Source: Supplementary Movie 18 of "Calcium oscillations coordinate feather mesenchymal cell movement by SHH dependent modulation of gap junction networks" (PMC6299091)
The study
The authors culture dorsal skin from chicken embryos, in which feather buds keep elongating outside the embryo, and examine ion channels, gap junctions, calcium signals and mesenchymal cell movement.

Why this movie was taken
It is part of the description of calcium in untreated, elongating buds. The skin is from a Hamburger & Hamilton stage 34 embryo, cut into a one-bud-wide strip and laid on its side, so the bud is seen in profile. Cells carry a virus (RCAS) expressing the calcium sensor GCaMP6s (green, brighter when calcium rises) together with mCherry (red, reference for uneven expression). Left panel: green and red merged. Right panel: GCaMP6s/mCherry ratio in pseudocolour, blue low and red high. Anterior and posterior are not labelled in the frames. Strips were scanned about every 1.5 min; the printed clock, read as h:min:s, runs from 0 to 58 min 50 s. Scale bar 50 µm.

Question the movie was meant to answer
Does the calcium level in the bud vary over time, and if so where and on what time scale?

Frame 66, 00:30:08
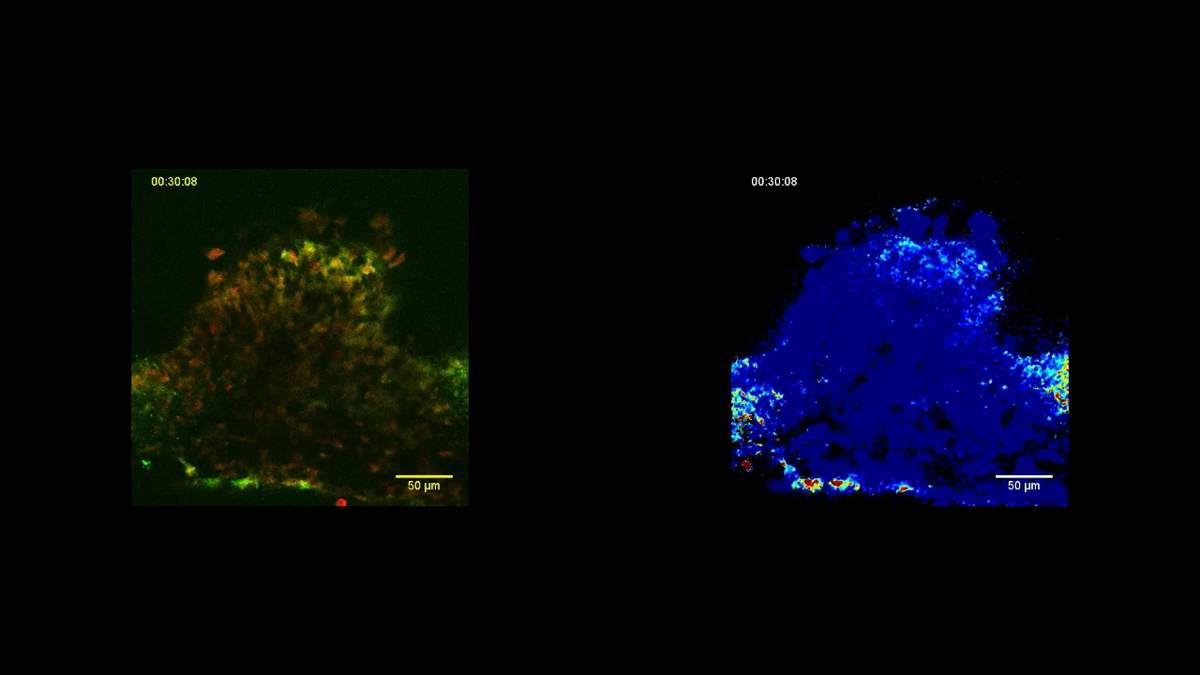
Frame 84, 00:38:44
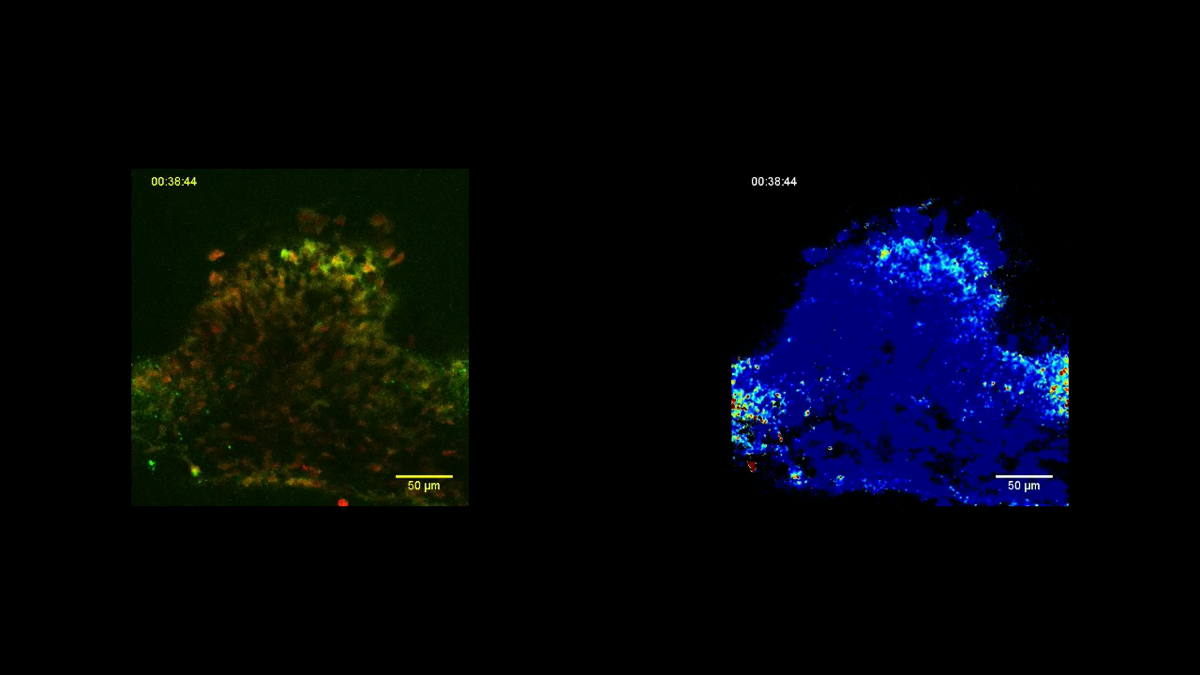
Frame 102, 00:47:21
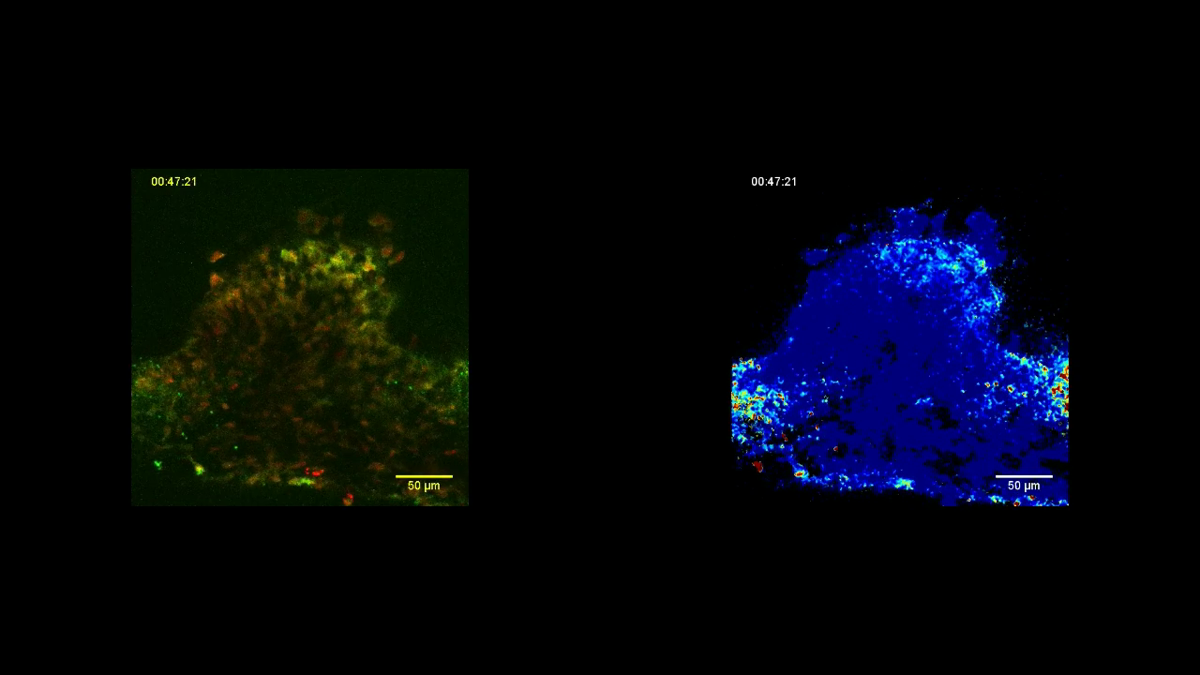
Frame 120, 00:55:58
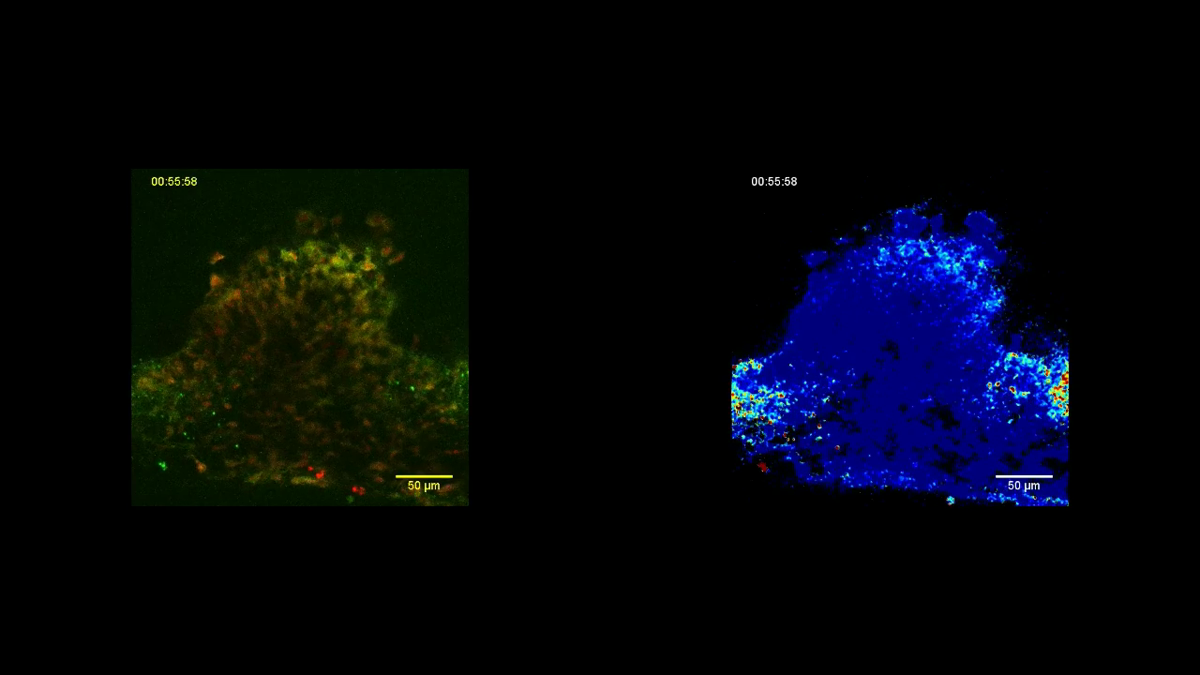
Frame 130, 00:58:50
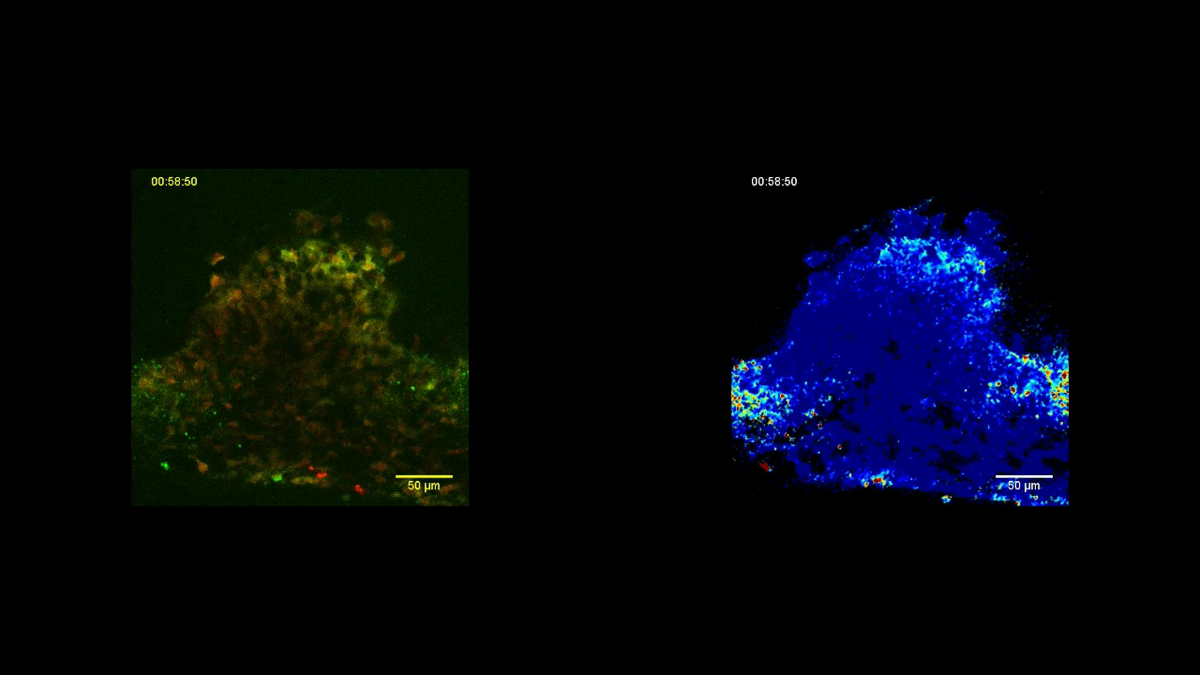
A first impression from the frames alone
One-scan group surge across the whole active zone, followed by a level at or below the starting one. Seen: at 53:05 the zone has low ratios. At 54:31 it rises from under the tip to the flank patch, with several cells near the top of the scale and GCaMP6s brighter in the merged panel. At 55:58 it is slightly below its earlier level. A smaller surge at 40:10 is also followed by a dip through 43:03. The surge at 14:21 is a flare on top of an already high state. Inference: many cells fire within one scan interval, so they probably share coupling or a trigger. The low afterwards could be a refractory phase, for example depleted stores or inactivated channels. Gaps of about 26 and 14 min do not establish a period, and surges between scans would be missed.

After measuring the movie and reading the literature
Brief group calcium surge in a feather bud
In one elongating chick feather bud, one scan in an hour showed a calcium-sensor rise in 98% of patches of the active zone and 87% of patches in the rest of the bud, but not in the skin beside it; a true calcium low afterwards is not shown.

Three tests this claim needs could not be made: the order in which cells fire, whether channel or gap-junction block removes the event, and repetition in a second bud at the same sampling. The paper's own plot of the strip recording, Supplementary Fig. 8d, could not be opened.

What is seen is one event in one bud. At 54:31, 1 of 40 testable scans, calcium-sensor green in the distal active zone stands 20% above its neighbours, while mCherry changes by 3%. 53 of 54 small patches rise, and 59% exceed twice their usual scatter, against 2% in a typical scan. In the rest of the bud 87% of 143 patches rise; in the skin beside it 58% of 62 do, close to chance. The tissue hardly shifts and nothing saturates. A shared calcium rise is the best reading. Not all is clean: red patches also peak weakly in this scan, some skin strips rise 6-8%, and the increase fades smoothly from the tip, so scattered light may explain part of the wider rise. Few separate cells outside the zone pass the threshold.

The 'low afterwards' is mostly dimming. At 55:58 zone green is 6% down, but mCherry is 4% down and the skin dims equally; the zone ratio is 1.5% low, within scatter. A 3-4% ratio deficit does last two scans in the rest of the bud, so a small true dip is not excluded. The 40:10 event is within scatter and has no ratio dip in the zone. The 14:21 event is moderate and shares strong responders with 54:31 (rank correlation 0.64), but two events are not a pattern.

Cause is untested. Independent 24-second transients would rarely coincide so widely; Movie 17, with a stricter threshold, has at most 9% of patches active. Scans 86 seconds apart cannot separate a wave, coupling or an outside disturbance. The only other untreated long recording (Movies 19 and 20) shows no isolated surge, but at eight-minute sampling; its largest one-scan departures, about 9%, come early, around the first slow rise. PMA and cyclopamine movies failed the artificial-rise check.

The nearest known result is the source paper: slow synchronized oscillations needing channels and gap junctions, and fast single-cell transients. What is left as new is one brief surge across most of the bud, unmentioned in the passages read. Small brief groups are known in fly lymph gland. This is a modest single observation.

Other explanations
1. Chance overlap of independent fast transients (about 5%): those average 24 s in the paper; in Movie 17 at most 9% of tiles were active at once, though by a stricter 4 SD threshold, so not like for like. In this movie's quiet scans, distant tiles correlate only 0.06-0.14 and tiles closer than 12 um 0.31.
2. Laser, detector or focus change (about 15% for the main surge): red +3.4% and the dimming afterwards show a common-mode part. Skin beside the bud, background and lower rows argue against it as the whole cause. No area at the zone's own rows is an equal-brightness control.
3. Scattered or out-of-focus light making the rise in the core (about 40%, that part only): the increment falls smoothly from 10 to 1-2 grey levels away from the tip.
4. Outside disturbance of the strip as trigger (about 20%): shift <=0.4 px, no control.
5. Crest of the slow oscillation (about 10%): scans either side are at baseline, so the event lasted under 2.9 min, against swings of about an hour or more in Fig. 5a and Movie 19.
The percentages overlap, since 3 and 4 can hold together with a real rise.

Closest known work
Nearest: PMC6299091 (source, opened): same tissue, synchronized slow oscillations and fast single-cell transients. Left as new: one bud-wide event shorter than 2.9 min, not mentioned in the text read.
PMC11032476 (opened): Drosophila lymph gland, recurring gap-junction communities of 3-14 cells; different organ, smaller groups.
PMC6404591 (opened): rat kidney mesenchyme, irregular transients; synchronized spread rarely seen.
PMC5317010 (opened): Drosophila wing disc, spikes, waves and oscillations with a proposed refractory phase; epithelium, stimulated with fly extract.

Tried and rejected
Refractory dip in the zone: not supported, since red and the non-participating base dim too; a 3-4% ratio deficit in the rest of the bud stays open. 40:10 as a group surge: within scatter. Saturation, image shift, frame repetition: excluded. Whole-field gain as sole cause: unlikely. Cell blobs gave 3-9 cells per region, so tiles were used; the blob result agrees for tip and flank (57% and 67% >2 SD) but in the core 0 of 3 and in the anterior 1 of 8 passed, so the wider rise rests on tiles. It also flagged 2 of 4 blobs in the right-hand skin.
Other movies: a check used masks with frame borders and was discarded; redone in a check. An injected +15% rise was recovered in untreated Movie 20 (51% of tiles >2 SD, 89% positive) but not in PMA (6%) or cyclopamine (11%). Those two show one-scan whole-mask jumps up to 46% and 30% at near-zero green, with at most 12% (PMA) and 21% (cyclopamine) of tiles >2 SD: treated as noise, not proven so. The G/R of the 'deep' region used too large a background and is ignored.

